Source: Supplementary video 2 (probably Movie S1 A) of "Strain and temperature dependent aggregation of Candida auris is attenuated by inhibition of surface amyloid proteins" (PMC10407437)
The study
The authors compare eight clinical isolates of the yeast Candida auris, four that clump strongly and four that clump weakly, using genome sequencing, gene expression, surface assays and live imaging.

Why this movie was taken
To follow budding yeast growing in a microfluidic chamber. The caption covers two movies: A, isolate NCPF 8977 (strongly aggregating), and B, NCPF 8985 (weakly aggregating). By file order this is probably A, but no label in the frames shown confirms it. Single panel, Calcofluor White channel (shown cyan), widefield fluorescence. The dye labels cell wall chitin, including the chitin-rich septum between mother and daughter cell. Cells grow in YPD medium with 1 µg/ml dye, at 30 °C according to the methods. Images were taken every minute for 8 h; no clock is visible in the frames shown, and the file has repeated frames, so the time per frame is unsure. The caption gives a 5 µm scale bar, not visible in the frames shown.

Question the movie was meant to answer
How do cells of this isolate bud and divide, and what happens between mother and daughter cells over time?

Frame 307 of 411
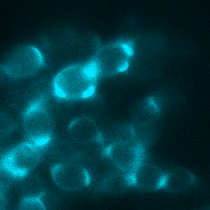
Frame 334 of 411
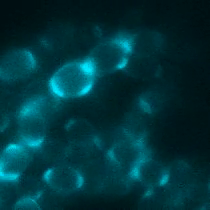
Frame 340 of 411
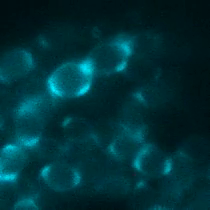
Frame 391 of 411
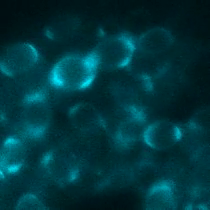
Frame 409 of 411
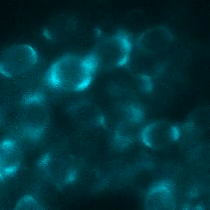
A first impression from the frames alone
A parting junction leaves similarly strong chitin on both cells. Seen: the single thick band resolves into two crescents of similar strength, one on each cell, and they draw slowly apart until the end. Established in budding yeasts: digestion from the daughter side leaves a chitin-rich scar on the mother and a weak birth scar on the daughter. Inference: a near-equal split could mean that the septum cleaves through its middle or tears mechanically, instead of being digested from the daughter side. The other possibility is that one crescent is an unrelated bud scar turned into contact.

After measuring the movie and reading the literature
Parting yeast cells share chitin only briefly equally
At the one Candida auris junction whose lineage could be traced, mother and daughter both carry a bright chitin patch as they slide apart, but the two look equal only for a while and the mother's ends about 1.3 to 2.4 times stronger, partly perhaps because the daughter's patch goes out of focus.

What cannot be settled comes first: there is one lineage-traced junction, one focal plane, no mutant and no electron microscopy, so the mechanism is untested.

Budding yeasts normally part unequally. In S. cerevisiae the septum-digesting enzymes are made on the bud side and undigested scar wall is seen only on the mother. The first reader saw one chitin band become two crescents of similar strength and proposed that the septum splits through its middle or tears.

The upper cell begins at frames 63-68 as a dim bud on the lower cell and can be followed by eye to the end. The lower cell is therefore the mother. The daughter buds again by about 182 while still joined.

Two patches do appear and separate, 12.5 px apart at 314 and 29.6 px at 411. The neck is saturated until about 318, the split begins as a shoulder at one side, and the patches then lie side by side, not face to face.

Similar strength is temporary. The mother/daughter ratio is 0.46 at 314, about 1 at 331-348 and 1.87 at 411. In 6 of 6 aperture settings the mother ends brighter, but the excess ranges from 1.3 to 2.4 at 411, and wide apertures keep the pair near equal until 365.

Why the ratio changes is less certain. Followed from 348 to 411, the daughter's patch keeps 0.58 of its signal, the second lowest of 20 patches, while her other scar keeps 1.15; general bleaching is not enough. But the same patch widens from 2.69 to 3.13 px, which points to some defocus or tilt, and the mother's patch doubled earlier as it turned. Integrating along the daughter's axis, her base still falls by 37% against 9% at her other end. I put ordinary mother-rich separation with a fading daughter remnant at about 45%, and optics as the main cause at about 25%.

In the other movie, probably the weakly aggregating isolate, 2 of 2 scored junctions keep chitin on both sides and end about twofold unequal (45 v 23; 44 v 75). Who is the mother there is unknown. Chitin on both cells at parting is thus not peculiar to the clumping isolate.

The source paper reports falling dye at separating bud sites without measuring the two faces; Fig. 4 stops near frame 240, and Fig. 3 shows high CTS1 in this isolate. That does not favour failed digestion.

What remains is a small one: a single time course of both faces in C. auris. Middle cleavage or tearing is not supported, though about 12% likely. A daughter that takes a real share of chitin and digests it after detachment is possible, but unproven.

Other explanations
(a) Optics (about 25%): turning of M's patch and defocus or tilt of D's base make most of the change in ratio. For: M doubles on turning, D's base widens, the result depends on aperture. Against: D's distal scar keeps its width and signal, and the axis-integrated D base, which tolerates blur along that axis, still falls 37% (838 to 525) while D's distal scar falls 9% (709 to 648). (b) One patch is not the other half of this neck (about 18%): another scar or bud site. For: the patches lie side by side, M's first shows as a ring-like arch at 314-318, M has several scars. Against: M's patch keeps roughly its place among M's scars and D's lies at its birth pole. (c) True near-equal middle cleavage or tearing (about 12%). For: similar values over 331-348, or to 365 with wide apertures; strong daughter chitin when first resolved. Against: inequality at the end in 6 of 6 settings, sideways sliding, no torn edge resolvable.

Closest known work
Nearest for this movie: PMC10407437 (source, opened): reports falling dye at separating bud sites; no per-face partition. Nearest for mechanism: PMC4951512 (opened): S. cerevisiae hydrolase programme restricted to the bud, so undigested scar wall is visible only on mothers; same direction, but here the daughter patch stays visible to the end. PMC8664941 (opened): C. auris ACE2/TAO3 deletion lowers CTS1 and leaves cells joined at septa; no parting followed. PMC12446338 (opened): C. albicans Cht3 loss impairs separation; no partition over time. PMC6434143 (abstract only): C. auris ageing, not septum faces. Left as new: one time course of both faces of a C. auris junction.

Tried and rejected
Partition before frame 318: saturated. Chitin conservation: M plus D goes 127, 156, 95, so no transfer between faces can be claimed. Defocus test: came out partly against my reading, since D's base widens. Control of 20 patches: D's fade is at the low end but not unique; some controls jump by up to 12 px between images and may be mistracked, and D's base itself is one of the 20. Automatic tracking of M's left scar merged with the bottom scar from 293, so positions by eye were used. Upper founder pair (frames 157-212): saturated, birth unknown, not scored. Movie B: the left daughter's tracker is valid only from about 394 and two labels coincide earlier.

